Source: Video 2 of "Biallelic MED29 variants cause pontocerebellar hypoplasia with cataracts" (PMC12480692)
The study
The authors study a MED29 variant found in two siblings with a brain disorder. MED29 is a subunit of the Mediator complex, which regulates gene transcription. To test what the gene does, they inject one-cell zebrafish embryos with a translation-blocking morpholino against med29 and examine the larvae; they also use mouse neurons and mouse embryos.

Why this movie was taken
It is a representative recording of the touch test. According to the supplementary legend, the larvae are MED29 morphants at 6 days post fertilization; Video 1 shows wild-type larvae for comparison. One sentence in the paper cites the two videos in the opposite order, so the treatment is not entirely certain. Larvae are touched lightly with a fine hairbrush and scored for trunk movement. Single panel, several larvae in view, filmed through a dissecting stereoscope with a DP72 colour camera. No fluorescent marker is described for this recording; colours are not a readout. No clock or scale bar is visible in the supplied frames; frame interval not given.

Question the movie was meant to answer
How do these larvae respond, if at all, to a light touch?

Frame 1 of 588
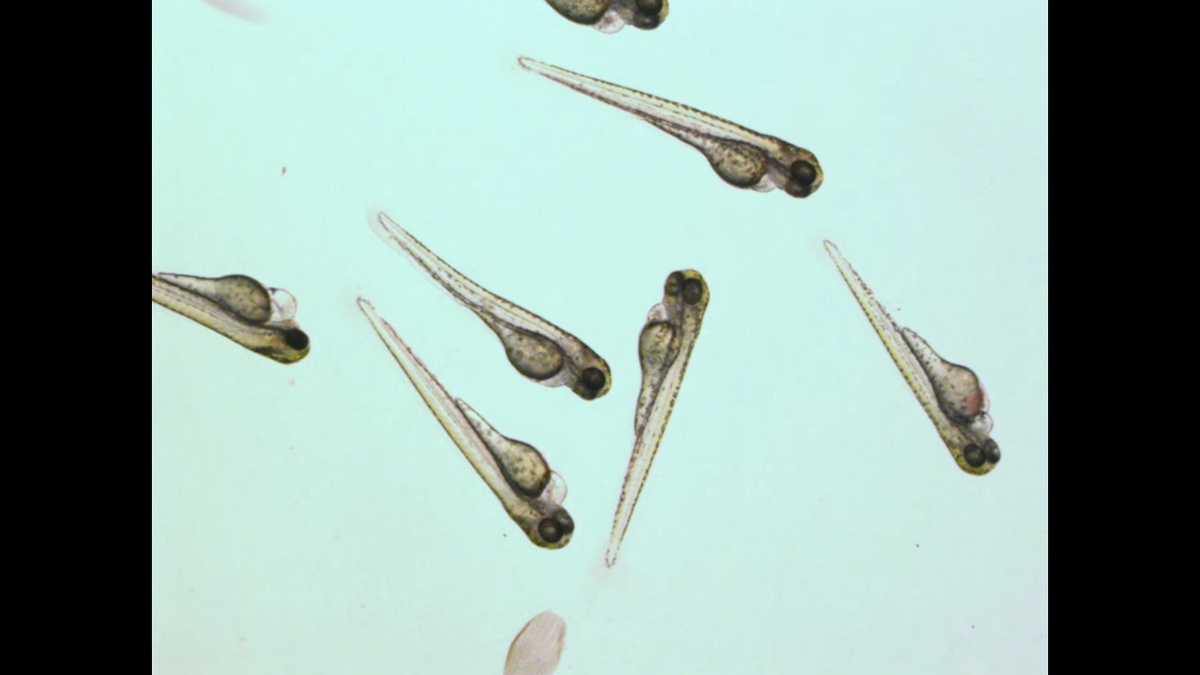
These zebrafish larvae carry a short sensorimotor chain that the brush is about to test. In zebrafish generally, touch excites trigeminal neurons in the head or Rohon-Beard and dorsal root ganglion neurons in the trunk. These drive hindbrain reticulospinal cells, including the Mauthner cell, and spinal interneurons; motor neurons then contract the myotomes on one side, bending the body into a C before it swims away. Mediator links transcription factors to RNA polymerase II, so losing Med29 could impair the building of any link, from sensory neuron to muscle. Failure to move would not by itself say which.

The larvae now rest with straight trunks, and no touch is evident yet. Pigmented eyes, melanophores and long tails show that the basic body plan has formed. However, they retain bulky yolks, whereas the larvae in the wild-type recording have slimmer yolks and look about a fifth longer, if the magnification is the same; this suggests delay or poor yolk use. Several have a clear, swollen sac between yolk and head, consistent with pericardial oedema and not seen in the wild-type recording; one also has a reddish patch there, possibly pooled blood. These features fit the morphant label but do not prove it. Two others are not specific: no inflated swim bladder is obvious and most lie on their sides, but the wild-type larvae look the same. One frame cannot distinguish rest from paralysis.

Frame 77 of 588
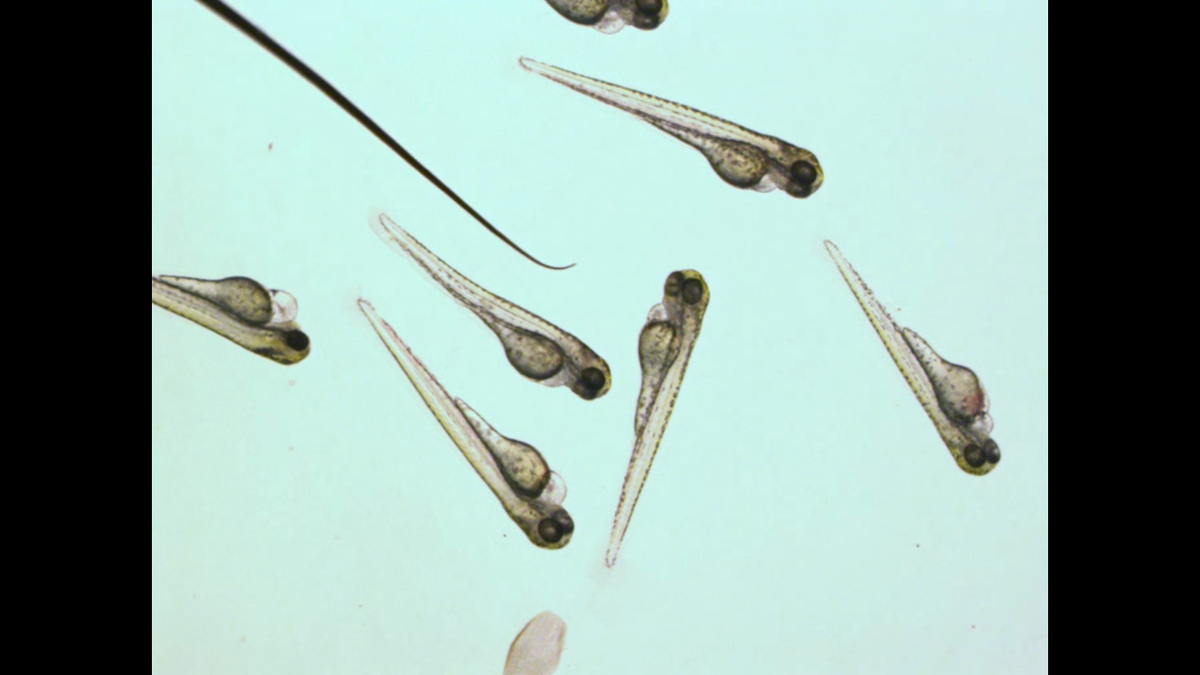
The larvae stay at rest as the bristle enters the water, and none has clearly been touched yet, so the touch circuit remains untested. The bristle breaks the surface, sinks into the larvae's focal plane and flexes, probably against the dish floor, with its tip stopping in open water between the back of one larva and the head of its neighbour. No trunk bends, and every larva keeps its place and posture. In the larva whose tail lies out of view, a thin strand crosses the swollen pericardial sac and one point on it briefly reddens and fades, probably blood filling a stretched heart, so this motionless animal is alive.

The approach may still deliver weaker cues. In healthy 6-day larvae, lateral-line hair cells sense nearby water flow, the ear senses vibration and the retina senses approaching objects; all can feed the same reticulospinal escape neurons. However, these cues often fall below threshold, so silence here is weak evidence of a deficit. Rest is no better evidence: healthy larvae of this age can swim in spontaneous bouts, but those in the wild-type recording also lie still before they are touched.

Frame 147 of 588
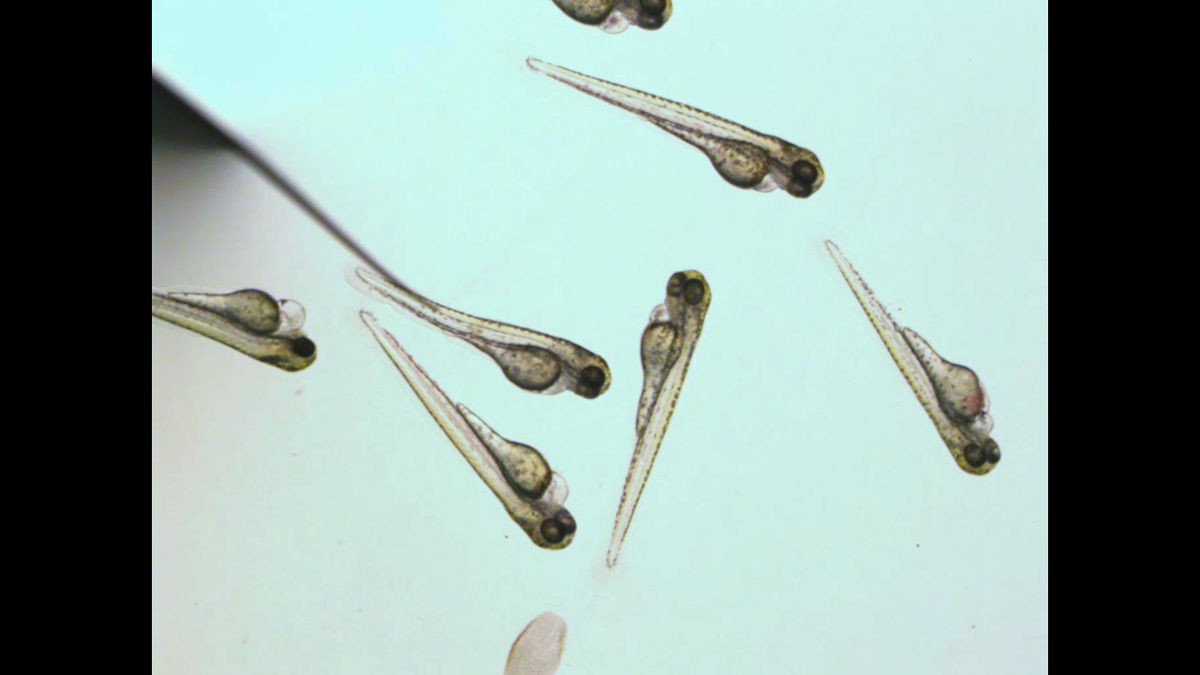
The bristle now reaches the tail of one larva, a region whose skin is supplied by trunk sensory neurons, but no escape follows. The bristle first crosses the tail, then lies along its dorsal edge, and the tail swings ventrally, away from it, while the head stays nearly in place. This looks like passive pushing. The larva lies on its side, and myotomes mainly bend the body left or right, so muscle-driven swimming would not readily produce this ventral swing. The shift also builds up gradually with the bristle and brings no forward travel.

The larva's failure to leave is compatible with a high threshold or a break somewhere between skin sensation and muscle, but the delay alone does not show one. In the wild-type recording, a larva also stays put through many images while the bristle overlaps and pushes its trunk, then bursts away. Each camera image here is held for three or four frames, so a twitch lasting only milliseconds could also be missed. Its neighbours shift only slightly, without bending, probably carried by water the brush disturbs.

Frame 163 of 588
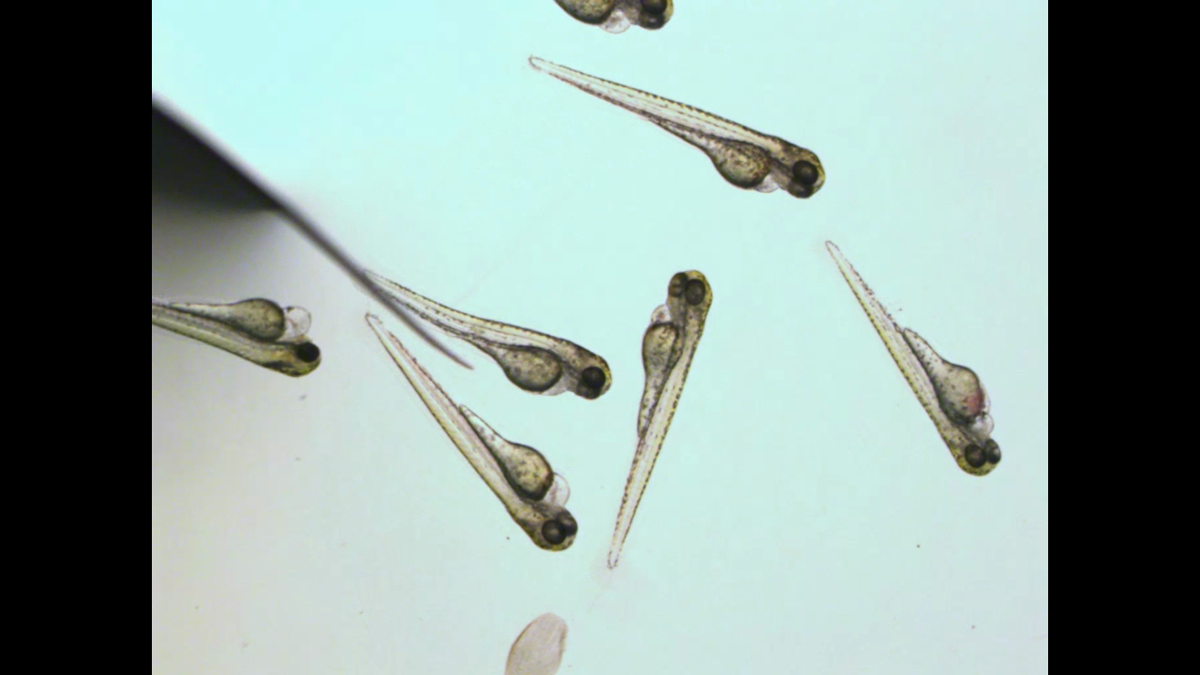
The larva still mounts no visible escape, although its tail skin now meets the bristle repeatedly. The bristle passes across the tail toward the belly side, returns to press the dorsal edge, then crosses again. The tail bows ventrally under pressure and straightens as the bristle moves over it, while the head and yolk hold their place. Bending that tracks the bristle looks passive; the straightening is probably elastic recoil of the notochord and surrounding tissues rather than muscle contraction.

Repetition strengthens the earlier reading, because a single stroke could miss or fall below threshold, whereas several are less likely to. Habituation is a poor explanation, since no initial response was seen to fade. Sensory, central and muscle failure all remain possible.

The larva nearest the brush shifts slightly, but a loose speck beside it drifts the same way, which supports water movement rather than swimming. The other larvae stay essentially still.

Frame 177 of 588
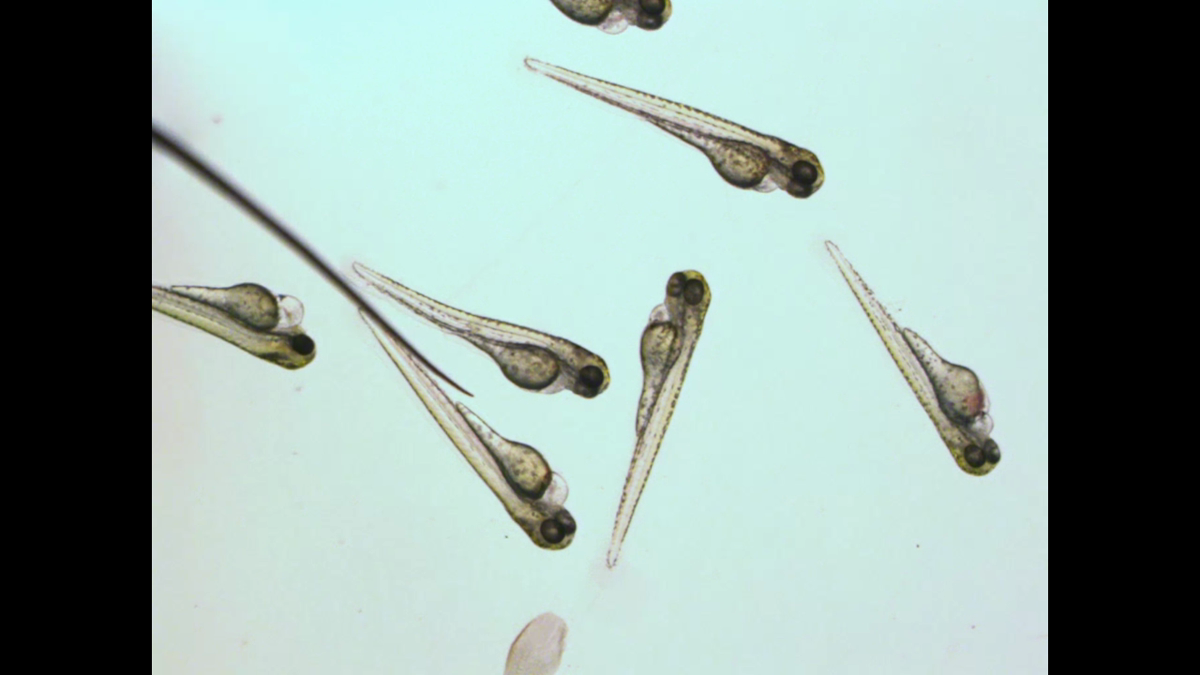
A second larva now probably receives a tail touch, again without a visible escape. The bristle slides on and off the first larva's tail, then leaves it on the belly side and comes to lie across the neighbour's tail tip and alongside its dorsal-facing or ventral fin edge, though overlap in this view cannot prove skin contact. The neighbour's trunk stays straight and its head holds its place. This contact is very recent, so its silence counts for less than the first larva's.

The first larva's tail springs back slightly once released, then rests. That fits passive elasticity, with no delayed swimming after the repeated strokes. The larva nearest the brush drifts a little together with the loose speck beside it, again pointing to water movement.

If the second larva also stays still, a single unusually weak animal becomes a poorer explanation, and a shared deficit more likely. Whether it lies in sensation, central circuits or muscle remains open, and general ill health, suggested by the oedema, could contribute.

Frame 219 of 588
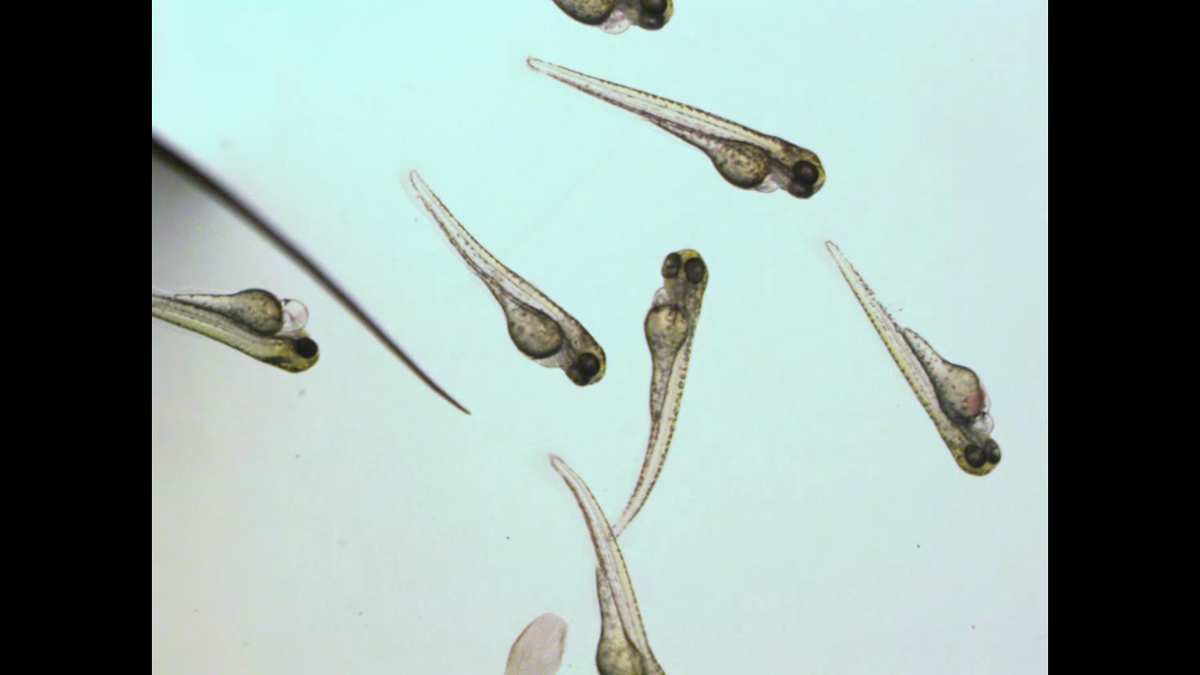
The second larva now swims away, so its whole chain from skin to muscle can work. It stays straight while the bristle crosses its tail, moves along the trunk and returns; only then, between frames 199 and 203, does its trunk curve strongly and blur with speed. It rolls off its side, bringing both eyes into view, and travels forward by nearly a body length, with its head leaving view. Active bending plus travel implies that motor neurons drove the myotomes, probably through reticulospinal and spinal circuits excited by trunk sensory neurons. The burst is slow to build: its head gains no more than about a third of a body length between successive images, whereas in the wild-type recording one escaping larva gains about a full body length in one such step. That points to weak thrust. Responding only after repeated strokes is less telling, because the wild-type larvae also stay through long contact.

This weakens my suggestion of a shared failure to respond: the deficit, if present, is partial or variable.

The first larva's tail swings dorsally as its neighbour leaves, probably through collision or wake, since its head hardly travels. The larva ahead bends its tail where the swimmer meets it and rolls a little; contact could have pushed it or triggered a weak contraction. More distant larvae remain still.

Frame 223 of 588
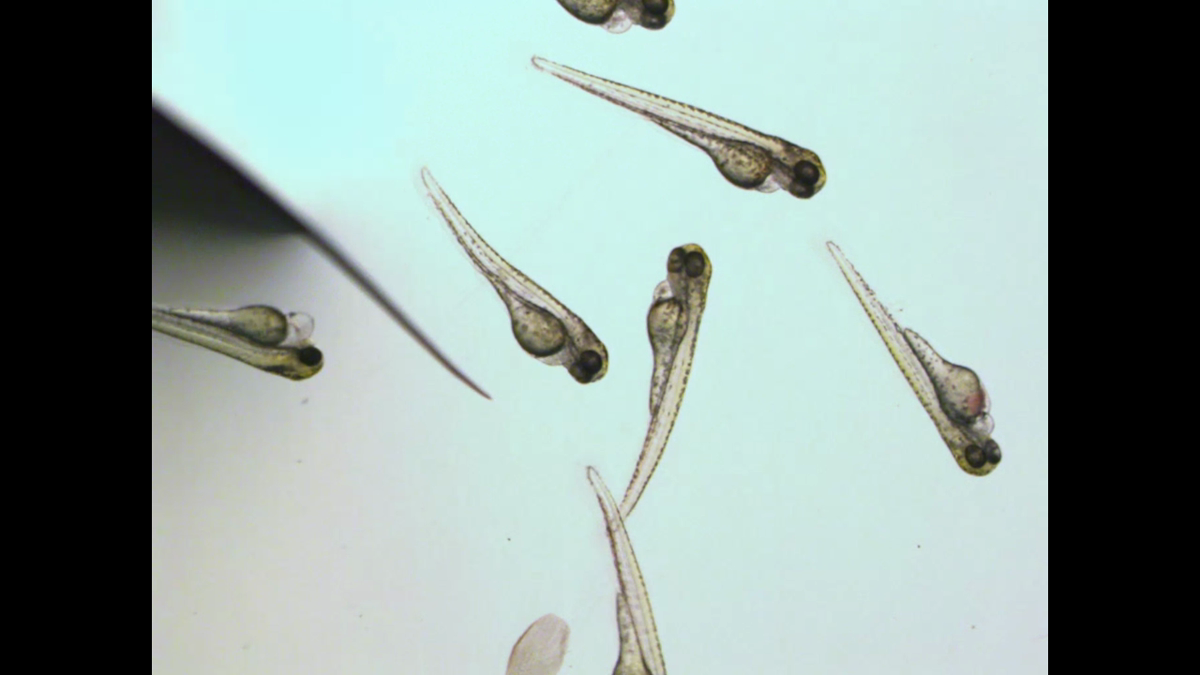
The swimming larva is still on its way, so its escape has not ended. Its head and yolk are leaving view while its visible tail slides headward by about a tenth of a body length and straightens from a curve. A relaxing bend with continued travel fits a tail beat ending in a glide, although with only one new image here further beats cannot be judged.

The bystander whose tail the swimmer crosses also straightens its own tail from a curve, while its head barely advances. Its eyes draw slightly closer together in view, so it is tipping back toward its side. Because it bent only when the swimmer struck it, this most likely reports elastic recoil of the notochord and trunk as the push eases; a weak contraction in response to the collision remains possible. Nearby loose material stays put, so bulk flow is unlikely.

The first larva's tail shifts slightly, without swimming. The larva beside the bristle again drifts with its neighbouring speck.

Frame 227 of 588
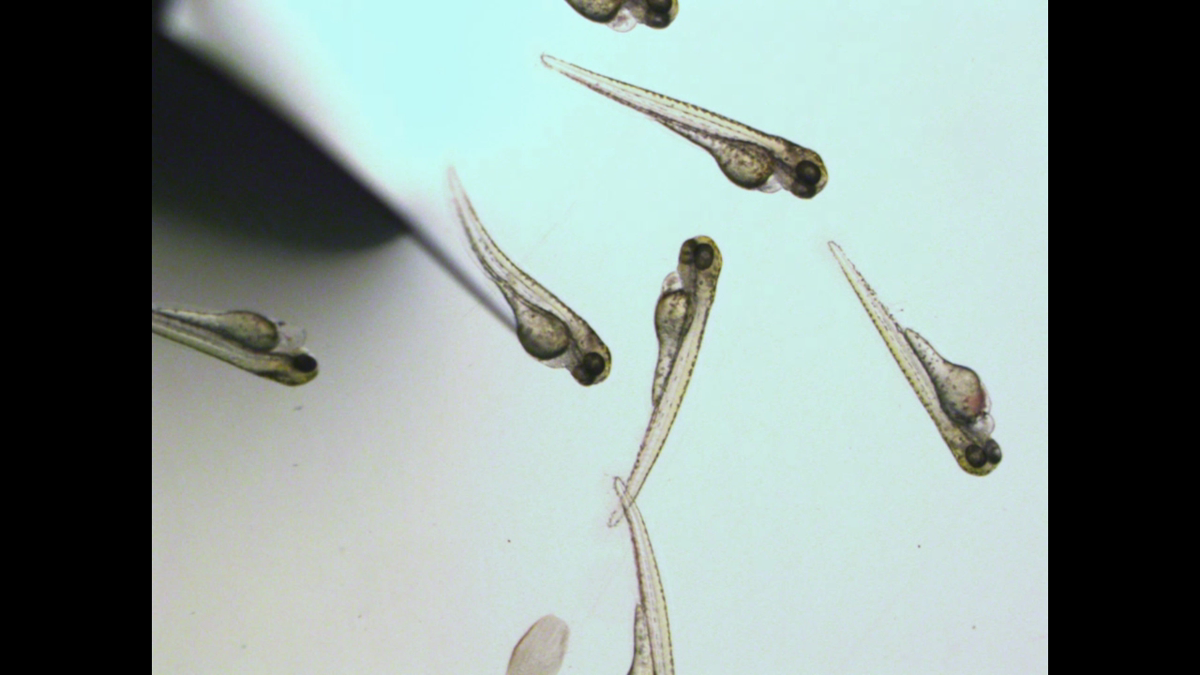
The first larva is stimulated again, now probably over the yolk, and still mounts no escape. The bristle runs along its ventral side and ends at the yolk margin, where skin is also supplied by somatosensory nerve endings in larval zebrafish. Its tail swings dorsally, away from the bristle, while the head barely moves. Because this larva lies on its side, a dorsal swing again fits pushing or displaced water better than myotome contraction. Only one image captures this contact, so its silence counts for little.

The swimmer's tail, still crossing the bystander's, moves a little further headward and remains gently bent. Its head is out of view, so it could be gliding, still beating or partly carried by water the brush displaces. The bystander shifts slightly the same way without a swimming bend, which displaced water can explain. The larva nearest the brush moves slightly the other way with its neighbouring speck, again suggesting drift. The most distant larva stays still.

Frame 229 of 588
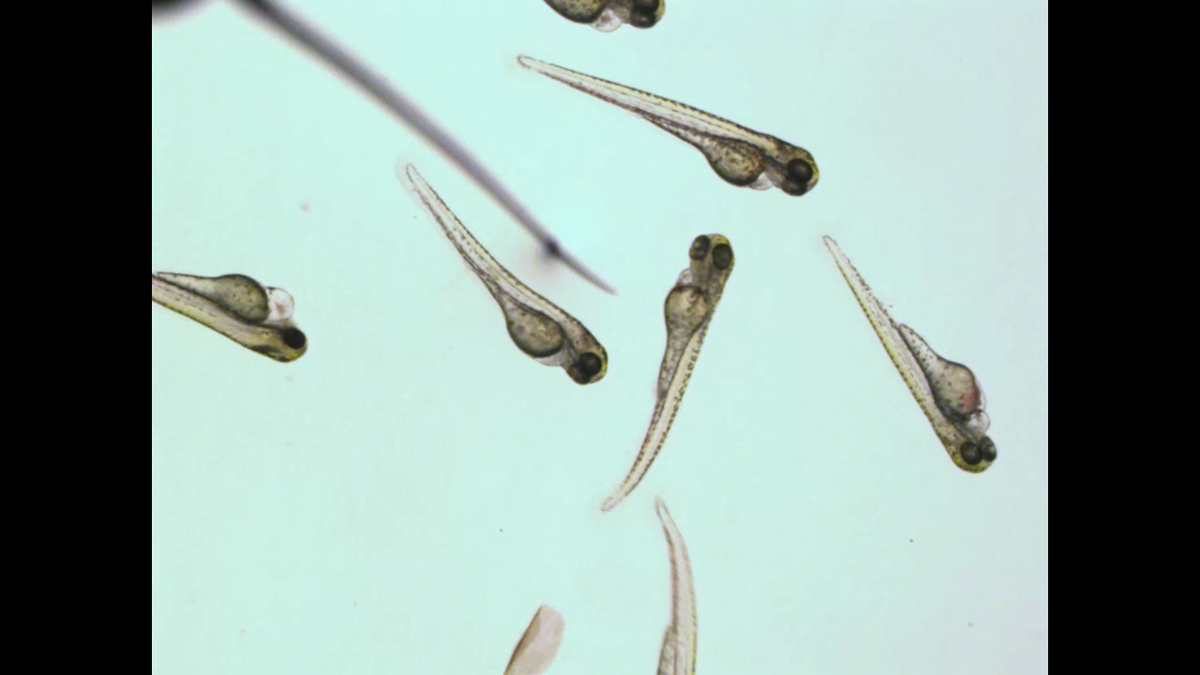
The first larva has still not escaped the yolk touch. Now that the bristle has left, its tail has swung back ventrally and almost straightened, while its head and yolk keep their place on the dish. This fits elastic recoil of the notochord and muscle, and supports reading the earlier dorsal swing as passive.

The swimmer, visible only by its tail, keeps travelling: the tail has moved on by about a sixth of a body length, clear of the bystander's, and is more strongly curved. With its head out of view, renewed myotome bending is likely but steering by water from the lifting brush cannot be excluded.

The bystander has rolled further off its side, separating its two eyes in view, and its tail has curved slightly. A weak contraction or postural correction could explain the roll, but so could water dragged by the brush; without clear forward travel, this is not an escape. The bristle tip now points into the water between the first larva and the bystander's head.

The brush and lighting change abruptly, but the camera delivers a new image only every three or four frames and this one arrives on schedule, so a quick lift of the brush is enough to explain the jump.

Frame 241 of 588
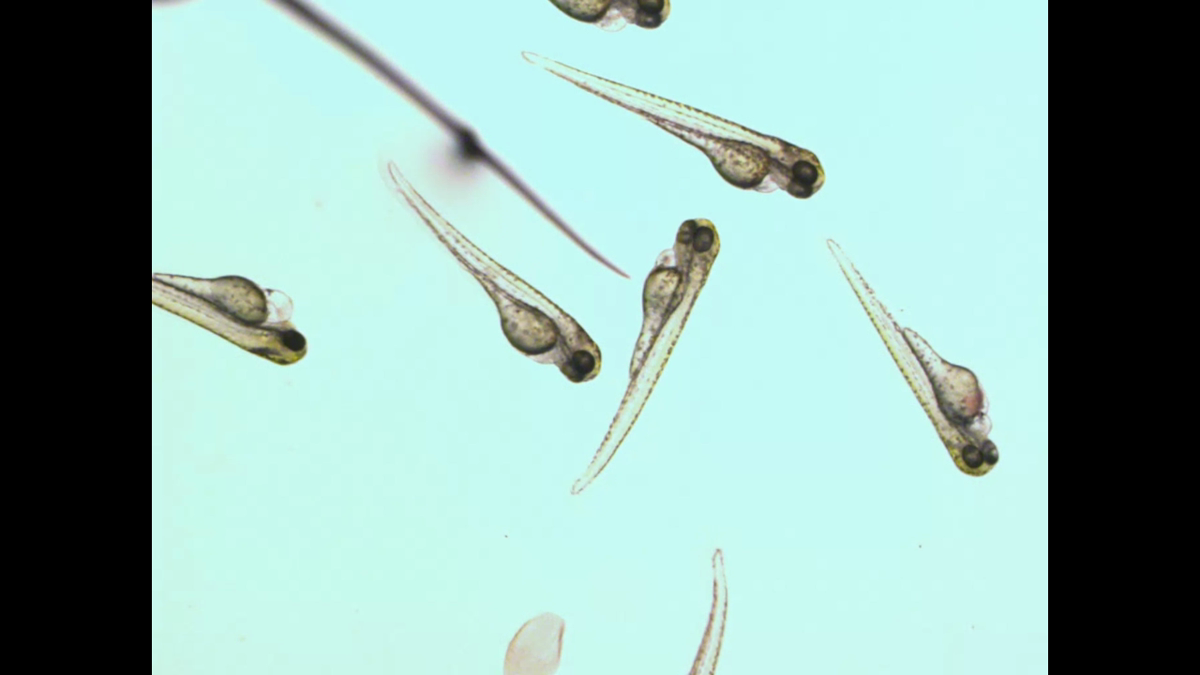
The swimmer has not stopped: its visible tail keeps withdrawing past the bystander, moving by roughly a quarter of a body length, while its curvature eases and the trunk behind it swings to a new angle. A turn of the hidden body, driven by left-right differences in myotome contraction, would produce this, with drifting water as a weaker alternative because a small loose speck nearby stays put. The loose flap does turn over at the start, probably stirred by the lifting brush. The escape that began on touch therefore lasts many images and includes turning, although it is slow.

The bystander stays quiet, even though the bristle tip now lies close to its yolk and pericardial sac without clearly touching them. It drifts slightly headward and toward the brush while its curved tail straightens, with no alternating bends or burst of speed. That fits relaxed myotomes and elastic recoil. Its eyes sit slightly closer together in view, so it has probably begun tipping back toward its side.

The first larva's tail shifts slightly without swimming, and the more distant larvae keep their postures. This pause adds no new evidence of touch failure, since no fresh contact is clear.

